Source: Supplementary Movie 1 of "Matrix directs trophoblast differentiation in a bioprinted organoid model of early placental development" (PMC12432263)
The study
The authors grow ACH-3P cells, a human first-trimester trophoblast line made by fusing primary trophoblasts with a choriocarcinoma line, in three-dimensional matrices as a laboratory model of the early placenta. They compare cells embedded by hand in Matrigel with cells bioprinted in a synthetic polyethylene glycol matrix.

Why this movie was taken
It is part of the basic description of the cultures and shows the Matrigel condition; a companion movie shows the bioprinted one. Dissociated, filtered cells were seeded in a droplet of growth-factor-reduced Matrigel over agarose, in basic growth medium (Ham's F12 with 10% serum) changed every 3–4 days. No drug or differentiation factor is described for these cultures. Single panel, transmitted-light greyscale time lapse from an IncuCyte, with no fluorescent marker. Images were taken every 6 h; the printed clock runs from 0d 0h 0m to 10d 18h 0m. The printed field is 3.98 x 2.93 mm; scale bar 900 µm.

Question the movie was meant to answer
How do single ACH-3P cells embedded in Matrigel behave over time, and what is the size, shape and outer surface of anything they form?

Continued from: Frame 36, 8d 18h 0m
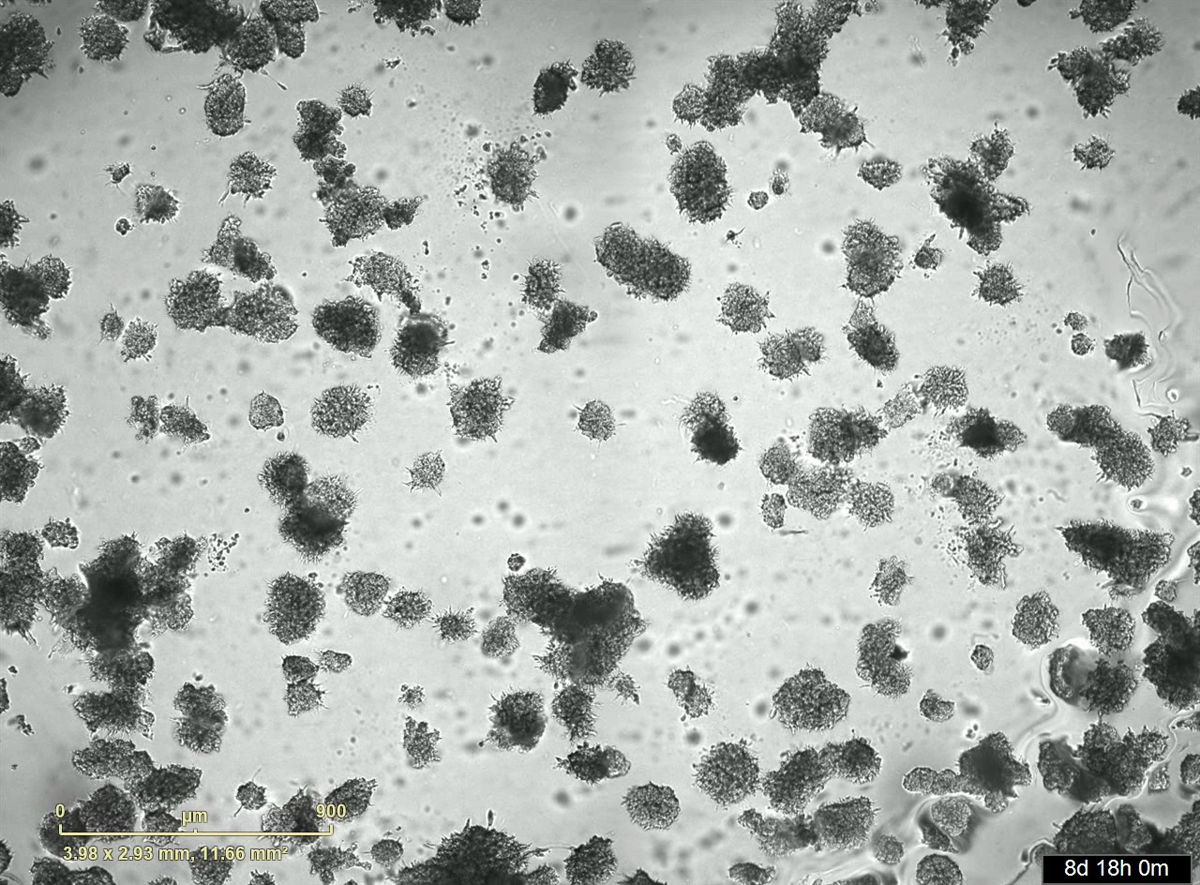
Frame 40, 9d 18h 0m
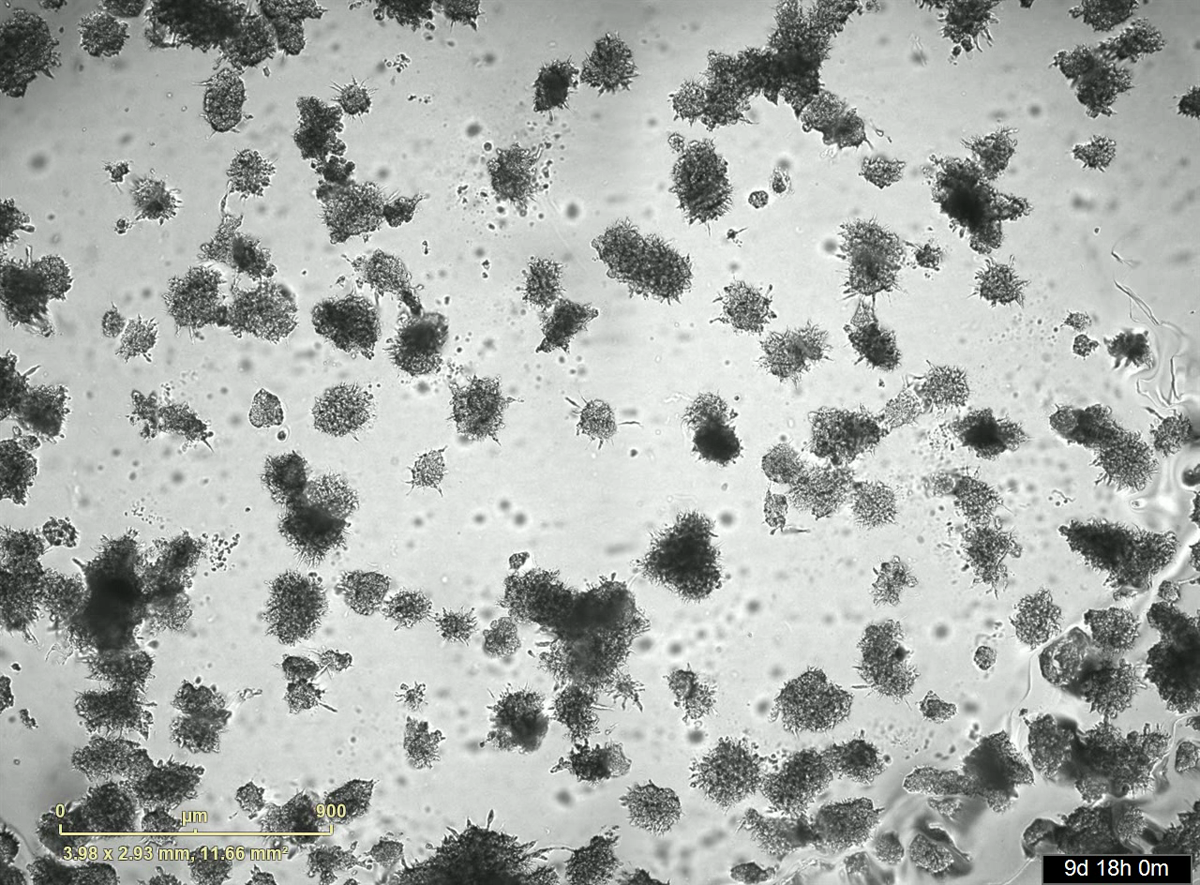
The ACH-3P colonies are now spending activity on their outer surface rather than on growth. Isolated spheroids widen by only about 1% in a day, so the plateau holds, yet many margins bear longer, more distinct spikes. One nearly round central colony sends out a few radial processes that lengthen from about 30–40 µm to 60–80 µm, tapering or thickening along their length. They look rod-like where the thin link to the margin is faint, but their radial alignment and steady outgrowth fit tethered protrusions, or elongated cells following them, better than free cells. Thin processes also bridge some neighbours, where they could probe or pull on the matrix between them, and a tuft of long, wavy processes lengthens beside the large multilobed colony on the left.

Elsewhere, small wavy bodies lie free in clear gel from about 9d 6h. Similar ribbons lay free at day 3, when colonies were far smaller, so debris is more likely than escaping cells. New particle patches and a small colony that loosens into rounded grains suggest continued shedding, probably with some cell death, which could help offset division.

The inward drift has stopped and reverses very slightly, by under 0.5%, although the folded corner still deforms, so much of the gel's tension may have been released or balanced.

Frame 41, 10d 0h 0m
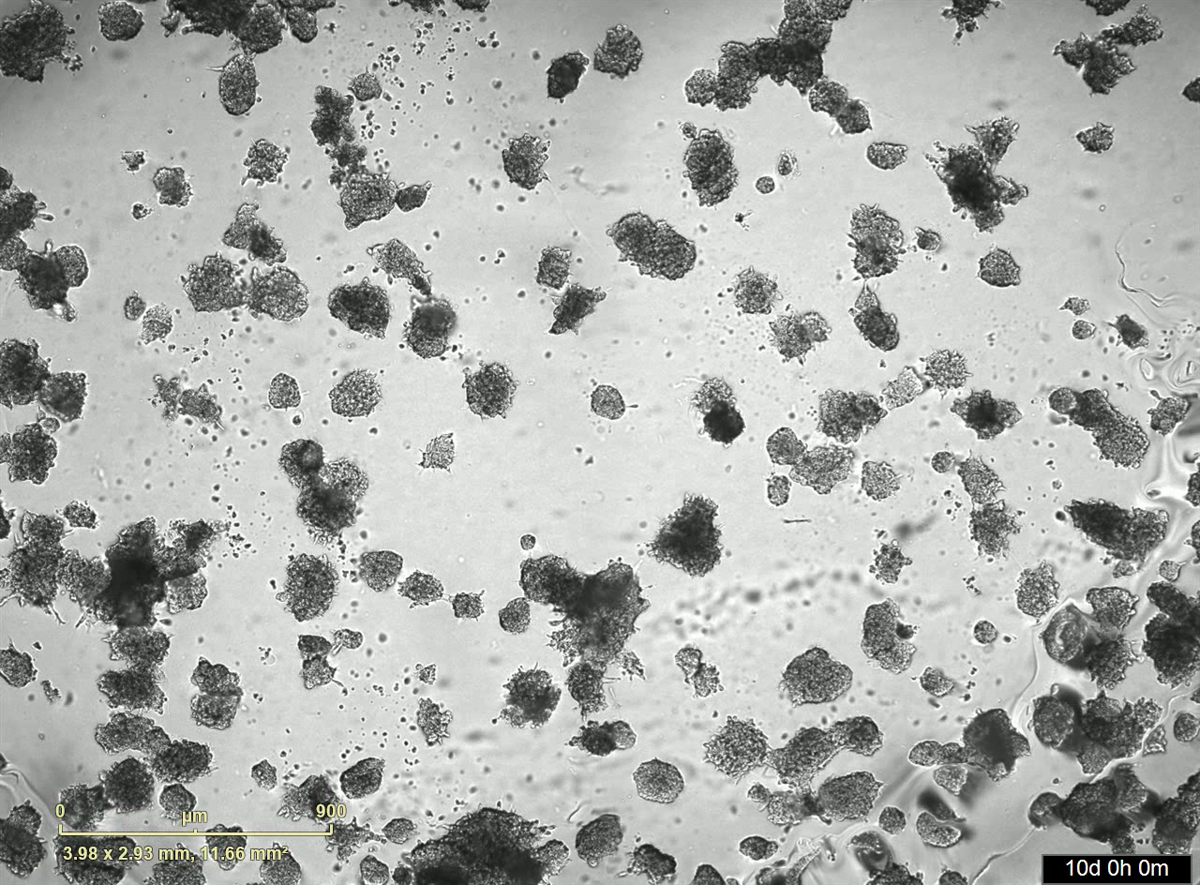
The ACH-3P colonies have abruptly pulled in their surfaces: within 6 h, most long spikes disappear across the field and margins become smooth or knobbly. Isolated bodies narrow by about 8%, up to 16%, including the lost spikes, while their texture stays sharp, and a gap opens between two touching colonies, so this is real retraction rather than focus alone. It is the third such episode, after days 3 and 6, and the companion bioprinted culture shows new gas bubbles at each of these clock times, which fits medium changes. Fresh serum could activate Rho-driven actomyosin contraction, although cooling or mechanical disturbance could do the same. A few colonies keep their spikes.

The central colony has lost most of its radial processes; one remains as a club-ended stub joined to the now smooth margin, as a withdrawing protrusion would. Small particles are scattered widely, especially between colonies on the left, while the patch around one upper colony clears. Fluid flow probably dislodged and redistributed shed cells or debris, but new death may contribute.

Beyond a common shift of roughly 65 µm, the colonies suddenly draw together by about 1.5–1.9%, after a day of stillness. At day 6 retraction halted gel shrinkage, so here a passive collapse or release of the gel during handling may add to cell contraction.

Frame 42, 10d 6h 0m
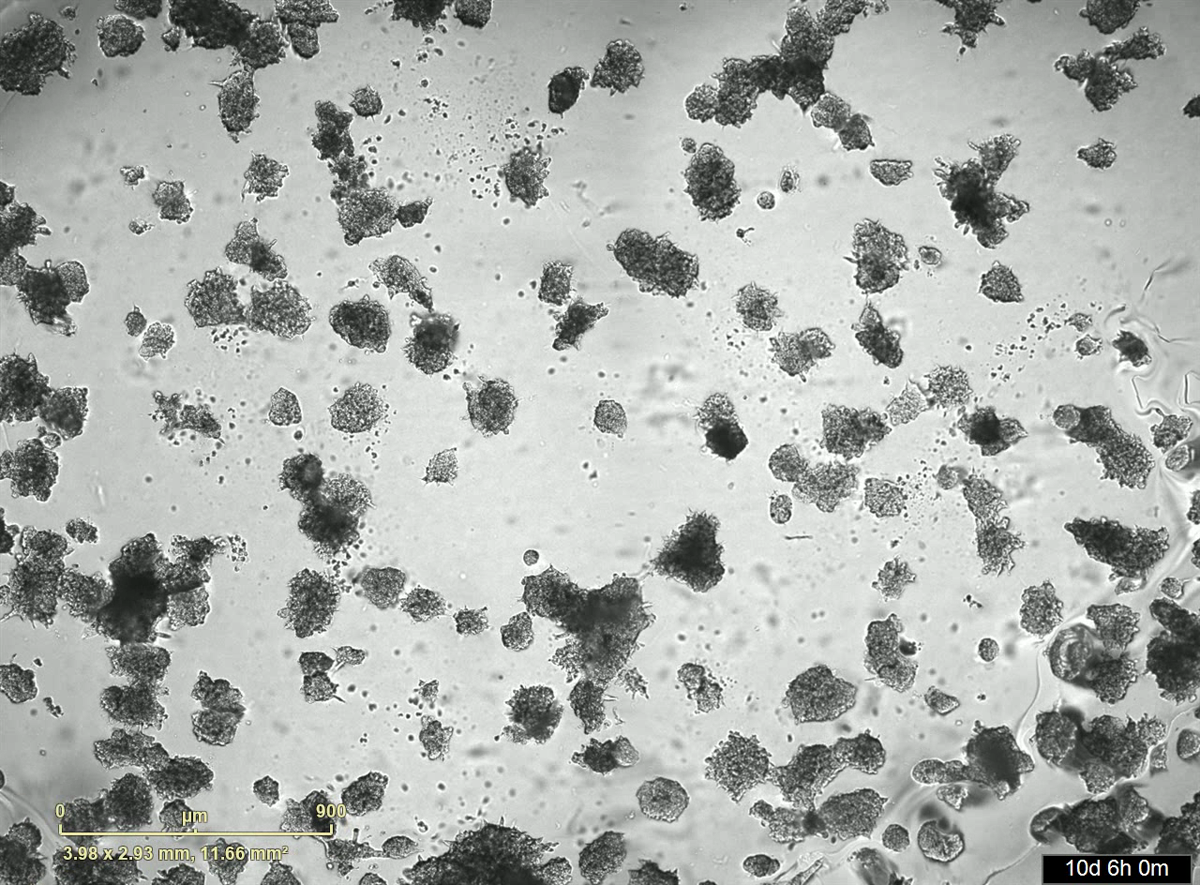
The ACH-3P colonies are starting to rebuild their surfaces after the retraction, without growing. Isolated spheroids keep their reduced widths, but several margins that were knobbly now carry short, blunt or pointed projections, clearest on the lower half of a two-part colony in the right half of the field. The last stub on the central colony is gone, and that colony is still almost smooth. Actin-based probing is probably resuming, as it did after day 6. Recovery is partial, and no cells stream outward.

Particles settle again locally. Grains return around one small colony that had looked clean only since 10d 0h and was already hazy and grain-covered before it, so this is more likely resettled debris than a new burst of death. Grains also gather around a small pair nearer the folded edge, where few lay before, and a loose colony on the left breaks up further. Apoptosis and detachment could both contribute. Elsewhere particles thin out, and a blurred trail disappears, so fluid is probably still moving older debris.

The field shifts almost together by roughly 50 µm, with only about 0.2% re-expansion, suggesting gel or plate movement more than local traction, while the edge folds change shape.

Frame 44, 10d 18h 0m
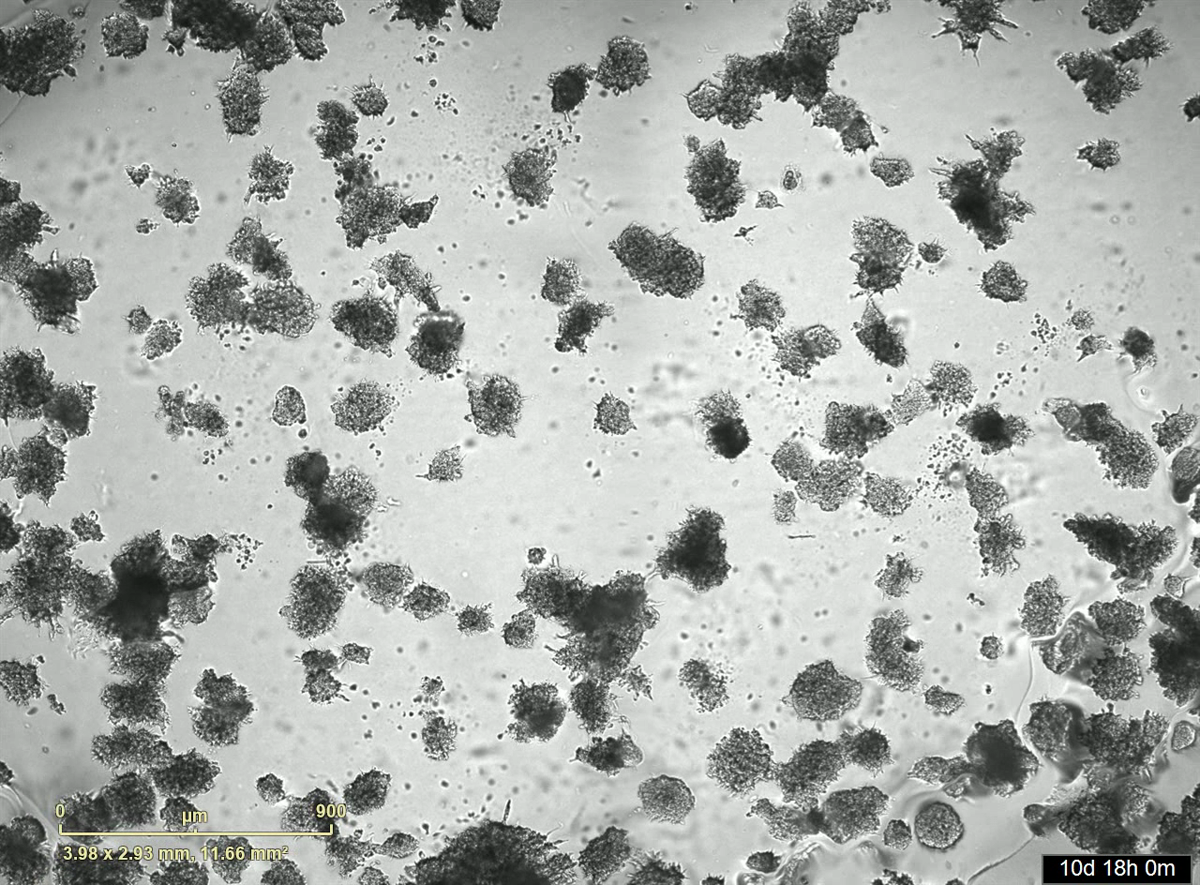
The ACH-3P colonies are re-engaging the gel: over 12 h, surface projections return across much of the field, including on small bodies that had been smooth. One small, smooth central colony becomes spiky by 10d 12h and more so by 10d 18h, while a star-shaped colony near the upper edge holds long, pointed processes. This second well-resolved recovery supports reversible actin-based probing, probably through integrins, rather than lasting loss of protrusive ability. Isolated outlines widen by about 5%, regaining much of the width lost at 10d 0h; regrown spikes and relaxation after contraction explain this better than division does. The gel shrinks again by about 0.3% as the spikes return, which fits renewed traction.

A tuft of rods and wavy bodies re-forms beside the left-hand multilobed colony, where a similar tuft stood before the retraction. It is probably made of tethered processes or elongated cells still joined to the colony, since no cell is followed leaving. Particle patches persist, and some colonies remain loose, so shedding or death may still offset growth.

The culture thus ends as compact spheroids, isolated ones mostly about 125–220 µm wide, beside larger merged masses. Their surfaces are dynamic and spiky, without demonstrated sustained invasion; a few, including a round body by the folds, stay smooth.

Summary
ACH-3P cells couple division, cell-cell adhesion and matrix contact, so dispersed cells in Matrigel build tissue largely in place. At 0d they are mostly single, rounded and 20–30 µm wide, with a few doublets or clumps. By 1d 12h many are 40–55 µm, and by 3d they are granular spheroids, mostly 65–85 µm. Their neighbours keep their arrangement, so proliferation explains growth better than aggregation of migrating cells. By 4d 12h many are 95–140 µm wide and short spikes are widespread. From about day 5, touching colonies lose their clefts and join, probably through cadherin adhesion and rearrangement. As spikes lengthen, the gel shrinks: by 1–2% up to 5d 18h, then, after a pause and slight relaxation at day 6, by some 4–6% between 6d 6h and 8d 12h. Expansion slows by 7d 18h and is near a plateau by 8d 18h, while particles gather beside colonies and the gel folds. Spikes, probably actin-based probes of the matrix, are long at 9d 18h, retract sharply by 10d 0h as bodies narrow by about 8%, and partly return by 10d 18h. No sustained invasion is seen.

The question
The movie answers partly. Size and overall form are clear: many single cells survive and grow into compact, roughly round spheroids (0d 0h to 4d 12h). Isolated ones end mostly between about 125 and 220 µm, some stay much smaller, and merged, lobed masses reach several hundred micrometres (7d 18h to 10d 18h). The outer surface is mostly irregular and spiky from day 4, clearest at 9d 18h, with single processes up to about 60–80 µm, but it changes with time, and a few colonies stay smooth. Six-hour imaging of one plane cannot resolve divisions, lumens, true volume or whether every colony is clonal. Without markers it cannot identify syncytiotrophoblast, extravillous trophoblast or dead cells, or the nature of the spikes; this line contains an HLA-G-positive fraction richer in pseudopodia (PMC2263055), which makes extravillous-like surface cells possible but not shown. A full comparison with the bioprinted culture lies outside this movie.

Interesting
1. Spikes retract within 6 h at days 3, 6 and 10, then regrow, and these are the only intervals in which isolated outlines clearly narrow. The companion bioprinted culture shows fresh bubbles at the same three clock times, so medium renewal is the likely common event; how it acts, perhaps through actomyosin contraction, is a guess. I am sure of day 10 and fairly sure of days 3 and 6. Test: log feeds, compare serum, serum-free and sham changes, and image LifeAct every few minutes with and without ROCK inhibition.

2. Gel shrinkage tracks spikiness up to day 8: it starts as spikes spread, nearly stops at the day-6 retraction, then resumes as they regrow. This suggests traction, though the abrupt 1.5–1.9% shrinkage at 10d 0h accompanies spike loss and may be partly passive. I am sure of the movement, not of the cause. Test: beads in the gel with and without cells, with ROCK or integrin inhibition.

3. Some touching colonies round into one mass within about 12 h, while others keep a cleft for days. Adhesion, tension or differentiation state may differ. Test: mix two fluorescently labelled populations, image E-cadherin, and distinguish cell mixing from syncytial fusion with membrane and nuclear markers.

4. Growth plateaus as particles spread. Division may have slowed, or loss may balance it. The plateau is moderately sure, since only outlines are measured; the balance is a guess. Test: EdU, cleaved caspase-3 and viability staining across days 6–10, at several seeding densities.

